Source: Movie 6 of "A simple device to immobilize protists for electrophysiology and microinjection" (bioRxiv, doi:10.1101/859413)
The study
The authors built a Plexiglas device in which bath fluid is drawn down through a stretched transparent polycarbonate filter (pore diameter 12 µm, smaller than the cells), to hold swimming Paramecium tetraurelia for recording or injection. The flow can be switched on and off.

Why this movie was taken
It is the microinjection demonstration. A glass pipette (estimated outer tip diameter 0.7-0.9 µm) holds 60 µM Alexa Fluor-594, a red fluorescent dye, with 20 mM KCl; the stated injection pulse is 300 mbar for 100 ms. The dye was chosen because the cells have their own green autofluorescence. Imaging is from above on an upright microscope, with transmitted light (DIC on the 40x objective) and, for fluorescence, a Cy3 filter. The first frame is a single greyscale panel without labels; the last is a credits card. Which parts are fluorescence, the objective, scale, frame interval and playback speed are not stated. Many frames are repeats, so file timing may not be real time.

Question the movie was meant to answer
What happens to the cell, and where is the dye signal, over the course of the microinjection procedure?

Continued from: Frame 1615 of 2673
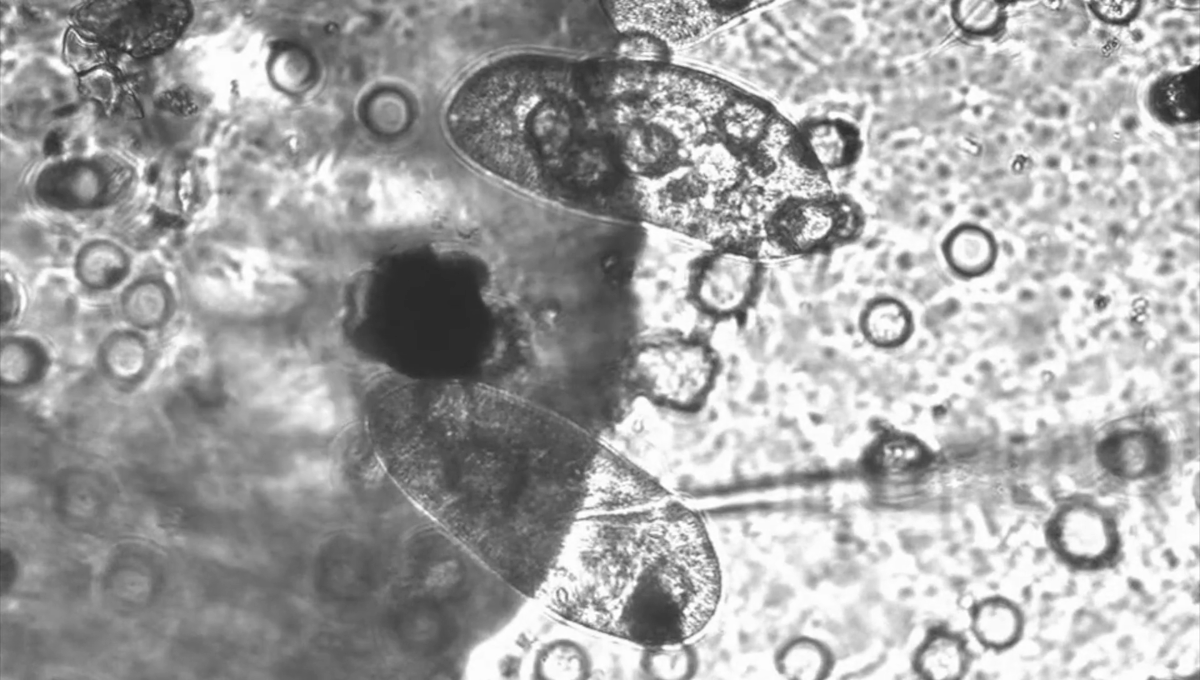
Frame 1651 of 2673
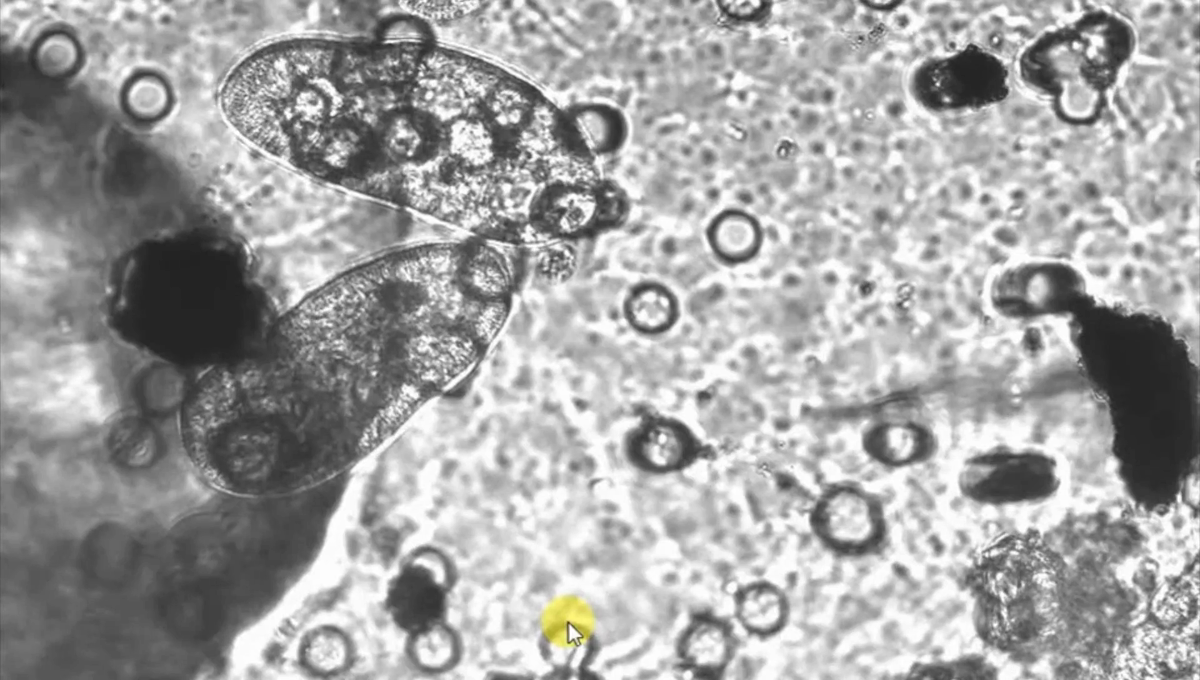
The lower *Paramecium* now lies free of the pipette, turned to a new angle beside the upper cell, while the pipette is an out-of-focus streak well clear of both. The scene fades out and back in, so withdrawal, any swimming and the elapsed time are hidden. If this is the injected cell, as is likely but unproven, its pellicle has survived withdrawal: the outline is continuous, without a bleb or mass trichocyst discharge, and striations along the margin fit docked trichocysts or cilia. Resealing needs fluorescence to confirm. Residual motility, a flow change or pipette drag could have turned it.

The upper cell keeps its place on the filter, so the field's displacement is a stage or camera move.

The rounded profiles now under the cell's two ends sit at filter positions already marked by pores before it turned: one then lay in the open, and the other was the dark profile beneath mid-cell. They are therefore pores, not organelles. The dark debris that had lain under the injected cell's end also stayed behind on the filter.

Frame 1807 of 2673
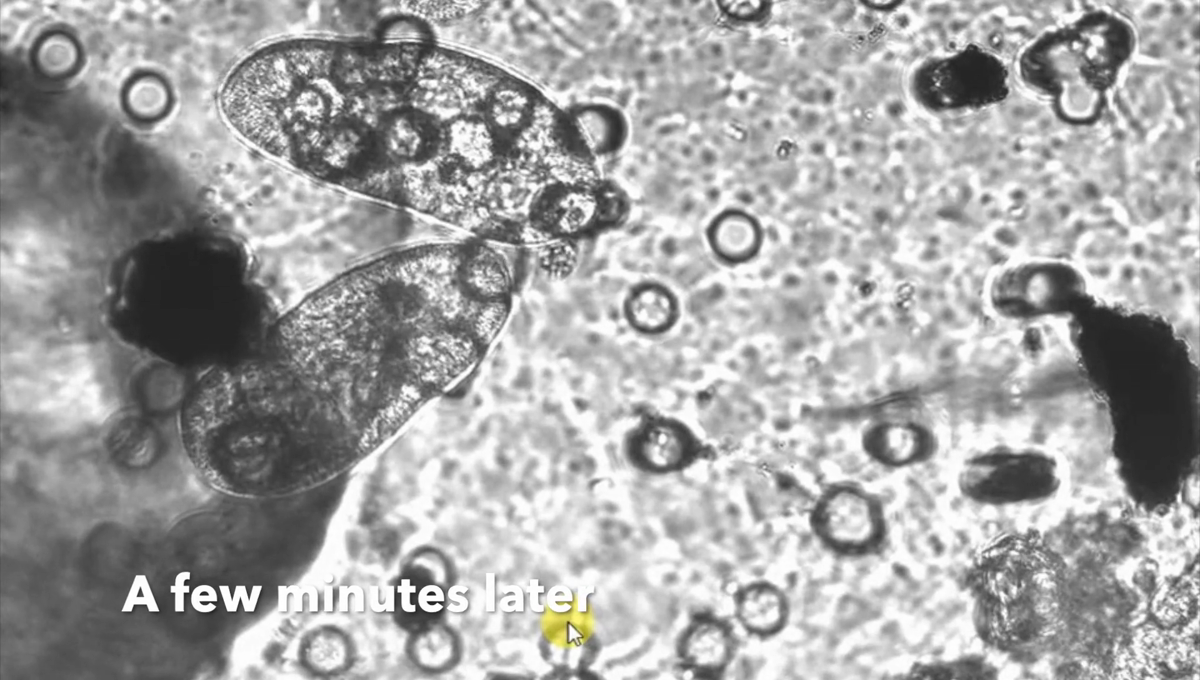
The lower *Paramecium*, probably the injected one, shows no sign of delayed collapse. It keeps the same position and smooth outline, with no swelling, bleb or mass trichocyst discharge. The new caption, "A few minutes later", fills in the elapsed time I had called hidden, presumably counted from before the scene break. If so, the pellicle has coped for minutes after withdrawal. An open hole would let calcium in and ions and cytoplasm out, and in other cells calcium entry triggers rapid membrane repair. A resealed wound is therefore likely, though only dye retention can test it.

Both cells stay put without a pipette touching them, so the downward flow is probably enough to hold them. Fine granules shift slightly inside each, more clearly in the upper cell, which fits a fluid cytoplasm but shows no directed cyclosis. The rounded profiles at the lower cell's two ends persist without emptying and match pore size, so they are probably filter pores seen through it rather than contractile vacuoles.

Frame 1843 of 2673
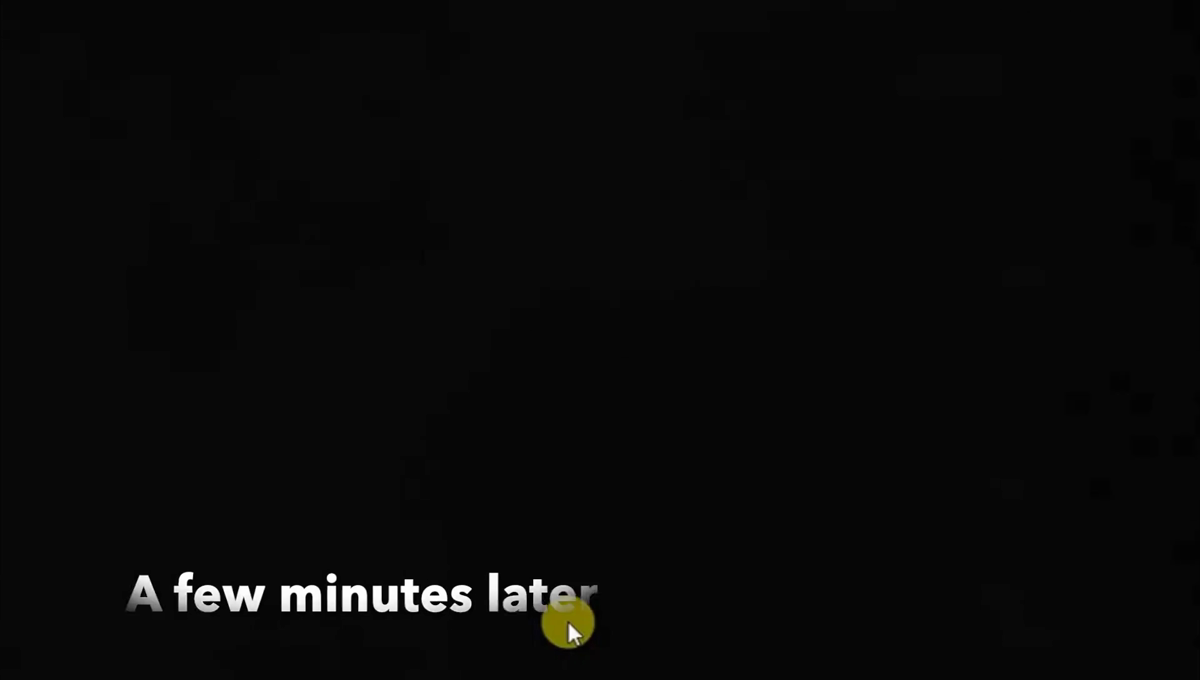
Neither *Paramecium* can be assessed during this interval: the whole view goes dark between neighbouring moments and stays dark. Cells, filter and debris all vanish together, so the transmitted light has been switched off, probably to change to fluorescence, as at the earlier mode change.

The absence of Alexa Fluor-594 signal does not show that the injected cell has lost its dye. Even the faint cell silhouette seen in fluorescence before the injection is missing, so excitation is probably still blocked. The dye-filled pipette, a useful control in the first blackout, has been moved well clear and may be out of view.

If fluorescence returns, a glow confined to the lower cell would identify it as the injected one and show that its membrane kept the dye after withdrawal, with the unpierced upper cell serving as the autofluorescence control. A dim lower cell would instead suggest leakage, bleaching or mistaken identity.

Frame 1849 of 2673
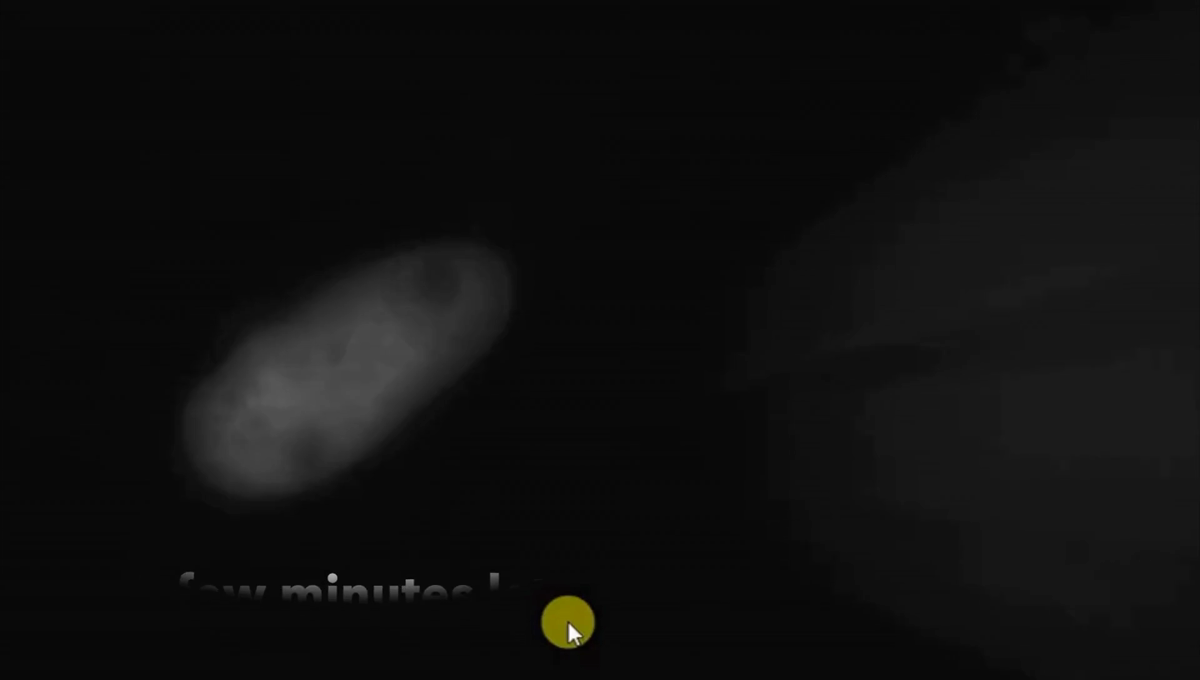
The lower *Paramecium* still holds Alexa Fluor-594 minutes after the pipette was withdrawn, which identifies it as the injected cell and strongly suggests that its membrane has resealed. Its glow returns abruptly with excitation, fills the cell from end to end and stops at a smooth outline, with no plume into the bath. An open hole would probably have let so small a dye escape by now, and in other cells micrometre-sized wounds close within seconds to minutes (PMC8017755). The unpierced upper cell shows no glow above the bath, so autofluorescence cannot explain the signal. The cell is about 1.7 times brighter than when last seen with the pipette in it. A change of exposure, focus or background is likely, and more dye could have entered before withdrawal, so the fraction retained cannot be measured.

No bolus-like peak remains, as expected from continued diffusion. Two dark, rounded regions stand out, one toward each end. Neither coincides with the pores beneath the ends, so both probably belong to the cell. Vacuoles that exclude the dye would look like this: food vacuoles fit, and one contractile vacuole per half is typical of this species.

The defocused pipette is visible as a dim fan well clear of the cell, so it was not out of view as I suggested.

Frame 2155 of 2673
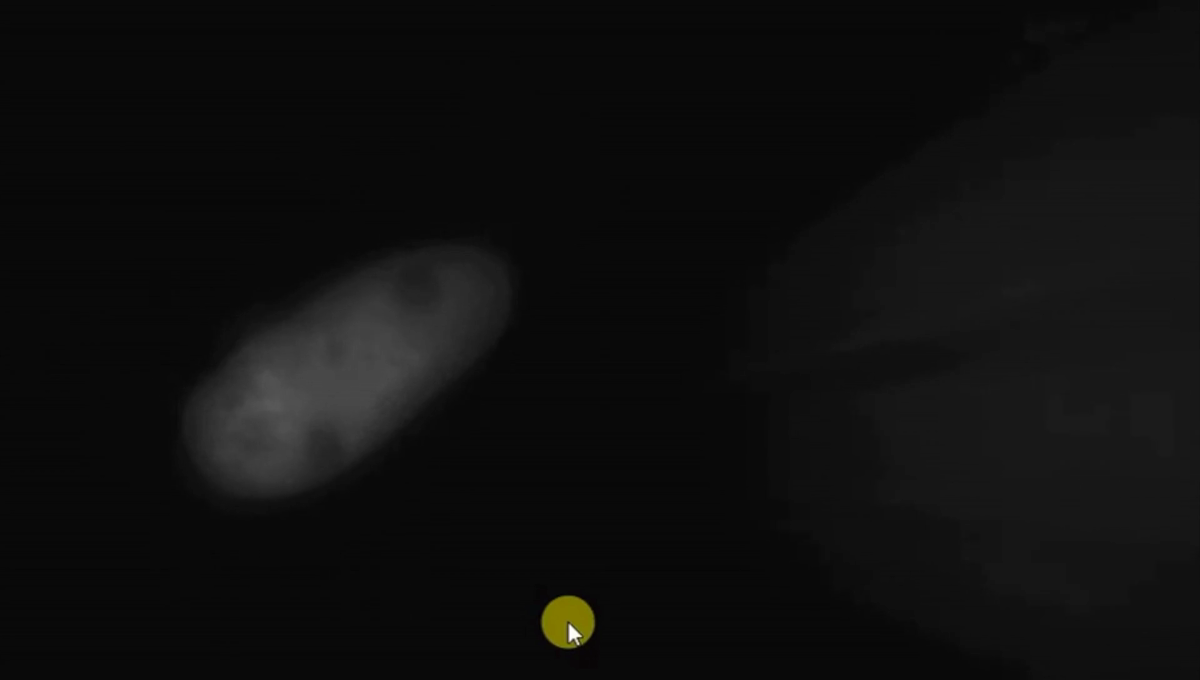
The resealed *Paramecium* keeps its Alexa Fluor-594 while its interior keeps moving. The two dark, rounded regions drift steadily in opposite directions along opposite flanks, each by about 5 µm toward mid-cell, although the outline stays put. This is the movie's best hint of cyclosis, because a circulating stream would carry bodies in opposite directions on its two sides; rotational streaming driven by microtubules is known in *P. bursaria* (PMC2131778). The shifts are small, however, and a fainter dark spot near mid-cell does not move. The region nearer the slightly brighter end becomes more distinct, and a dim ring with a darker centre emerges beside it. It could be another vacuole coming into focus, but it overlies a filter pore, so light from beneath may contribute.

The steady drift rules out filter pores for the two dark regions and argues against contractile vacuoles, which are anchored at fixed cortical sites. Food vacuoles excluding the dye fit best.

The cell's glow declines gradually by about 6%, which mild bleaching could explain. With no plume or swelling, any continuing leak must be slow.

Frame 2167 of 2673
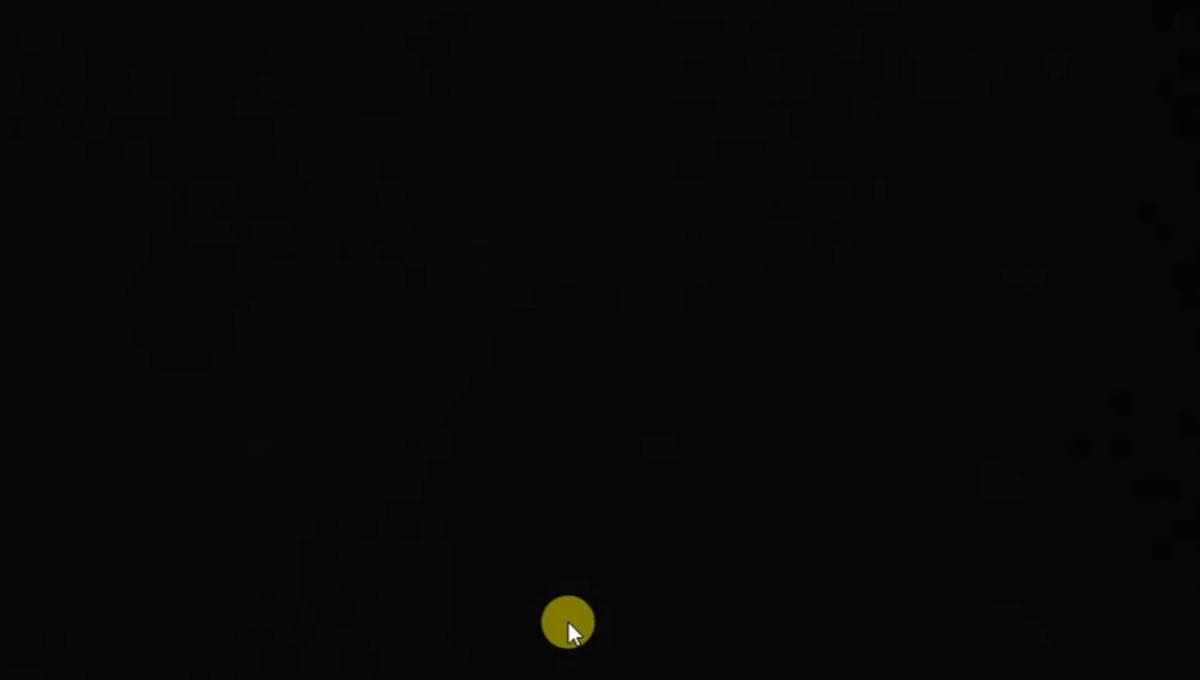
The *Paramecium* cannot be assessed in this dark view, but it still held its Alexa Fluor-594 at the last readable moment. Its glow ended at the same smooth outline, with no plume or swelling, and the dye-poor regions, probably food vacuoles, had not visibly moved further in that short time. The signals from the cell and the withdrawn pipette then vanished together. Leakage or bursting would not darken the separate pipette, so excitation was almost certainly switched off or blocked again. The faint patches left after brightening are blocky compression residue and cannot be read as cells or residual dye.

The blackout therefore leaves the case for resealing as it was: the membrane kept a small, soluble dye for minutes after withdrawal. If transmitted light returns, it could show whether the pellicle is still intact and whether vacuoles lie where the dye was excluded. Survival beyond this point, and normal swimming, remain untested.

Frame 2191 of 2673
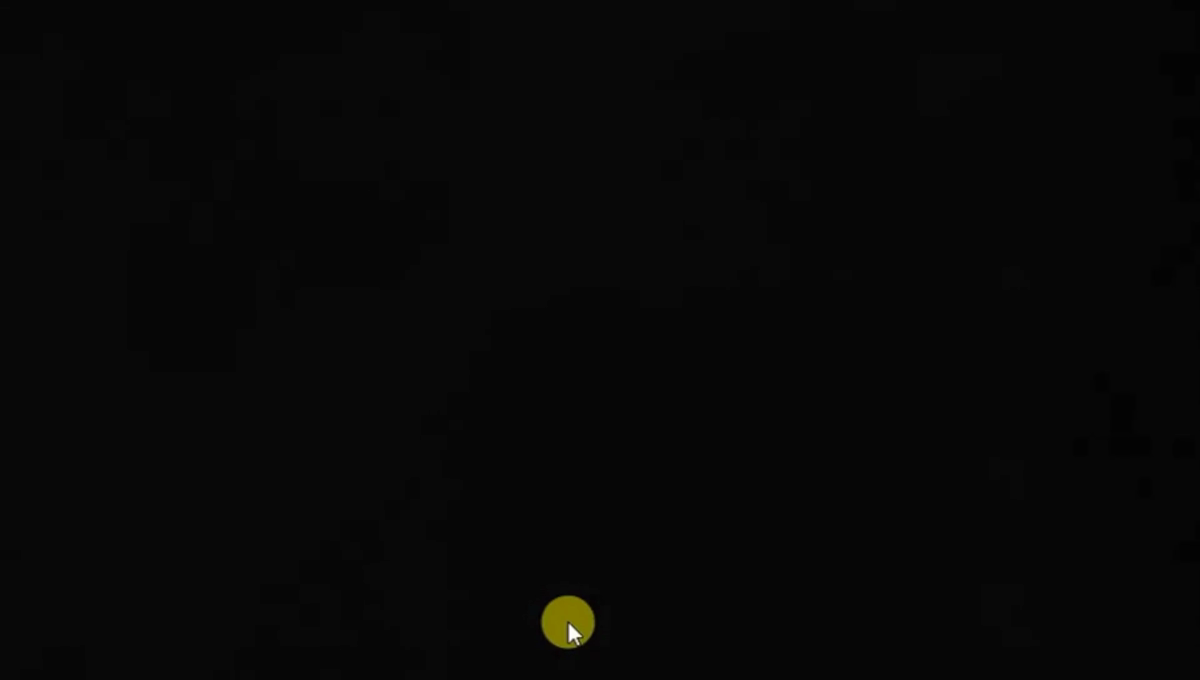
Nothing new can be learned about the *Paramecium* here: the view stays dark throughout, with no recognisable cell, filter or pipette even after brightening. The remaining patches only flicker in blocky steps of the faintest signal, so they cannot be read as residual Alexa Fluor-594, leaking dye or moving cells.

Because neither fluorescence nor transmitted light shows anything, the light path is probably still blocked between imaging modes. The continued darkness therefore neither strengthens nor weakens the case for resealing, which still rests on the dye having stayed within the cell's outline for minutes after withdrawal. During this gap the cell could have stayed on the filter, moved or been damaged without being seen. Only a returning view could show whether its pellicle is still intact.

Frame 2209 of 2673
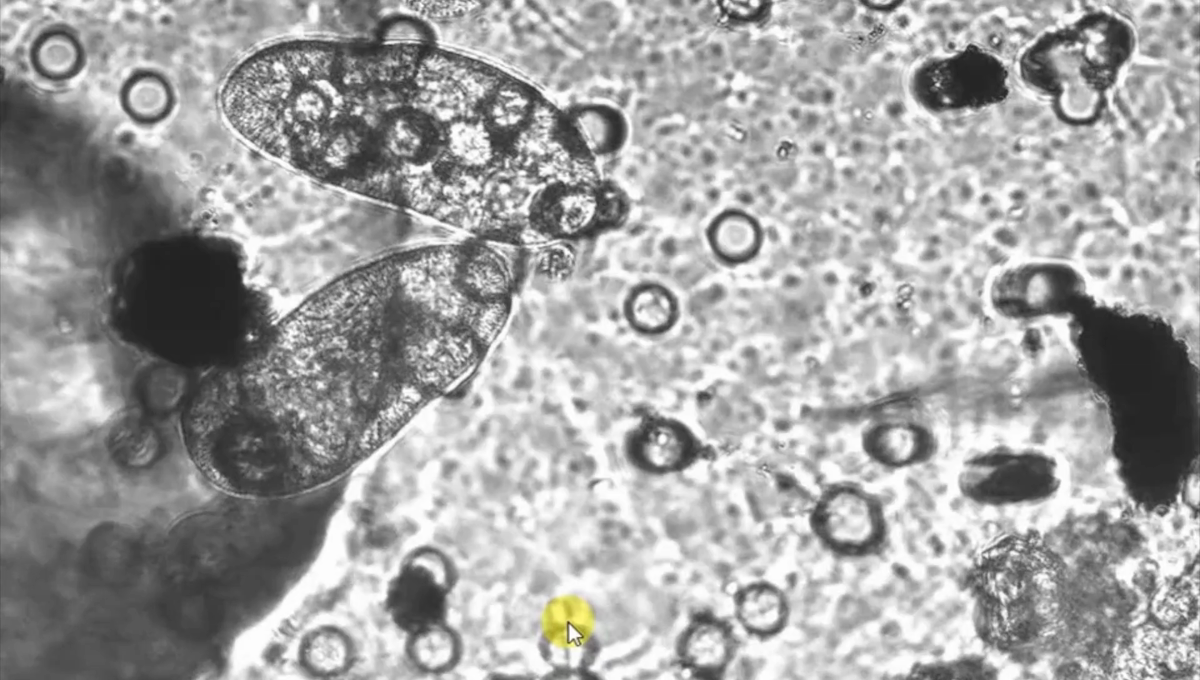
The injected *Paramecium* is still structurally intact after the fluorescence check. As transmitted light returns, briefly overexposed before the camera settles, its pellicle is smooth and continuous and its cytoplasm granular, with no bleb, obvious swelling or mass trichocyst discharge. Neither cell has visibly left its place on the filter, so no lasting displacement or rupture was hidden by the blackout. This supports a resealed membrane, but the evidence for sealing remains the retained Alexa Fluor-594, which this view cannot show. Intact structure also does not prove normal physiology: ciliary beating and swimming are untested while the flow probably holds the cell.

Since the last transmitted-light view, a dark area in one half of the injected cell has given way to bright, granular cytoplasm. Its contents have probably been rearranged, but the edge of the neighbouring debris has changed too, so loose material shifting beneath the cell could contribute. The profiles at the cell's two ends are unchanged and belong to the pores beneath, separate from the drifting dye-poor regions. A darker band across mid-cell lies where the background shading edge ran before the cell turned, so residue on the filter is likelier than the macronucleus.

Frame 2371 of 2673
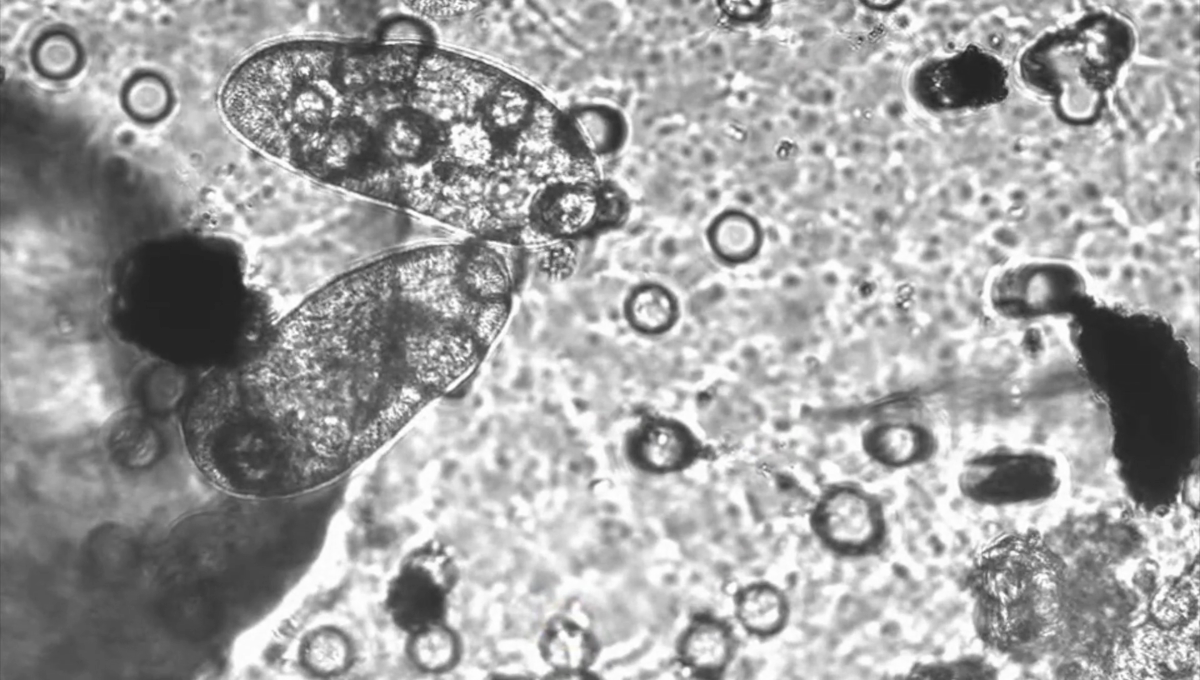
The injected *Paramecium* remains stable after the second dye check, with no sign of delayed injury. Its pellicle outline stays smooth and in place, without swelling, a bleb or mass trichocyst discharge. An unsealed wound would probably have upset its ion and water balance by now, so this stability agrees with resealing, although Alexa Fluor-594 cannot be followed in this view.

Fine granules rearrange slightly within both cells, and a small dark granule becomes visible among the upper cell's vacuoles, probably by moving into focus. This fits a still-fluid cytoplasm but shows no directed cyclosis. The rounded profiles at the injected cell's two ends stay fixed with the filter, as pores beneath it should. No contractile vacuole is seen to empty and refill, so the cell's water pumping remains unassessed, and the uncertain playback speed limits that test.

Both cells hold position without the pipette, so flow or weak motility could be keeping them there. Loose material shifts over a nearby pore, a weak hint that fluid is still moving. Ciliary beating and free swimming remain untested.

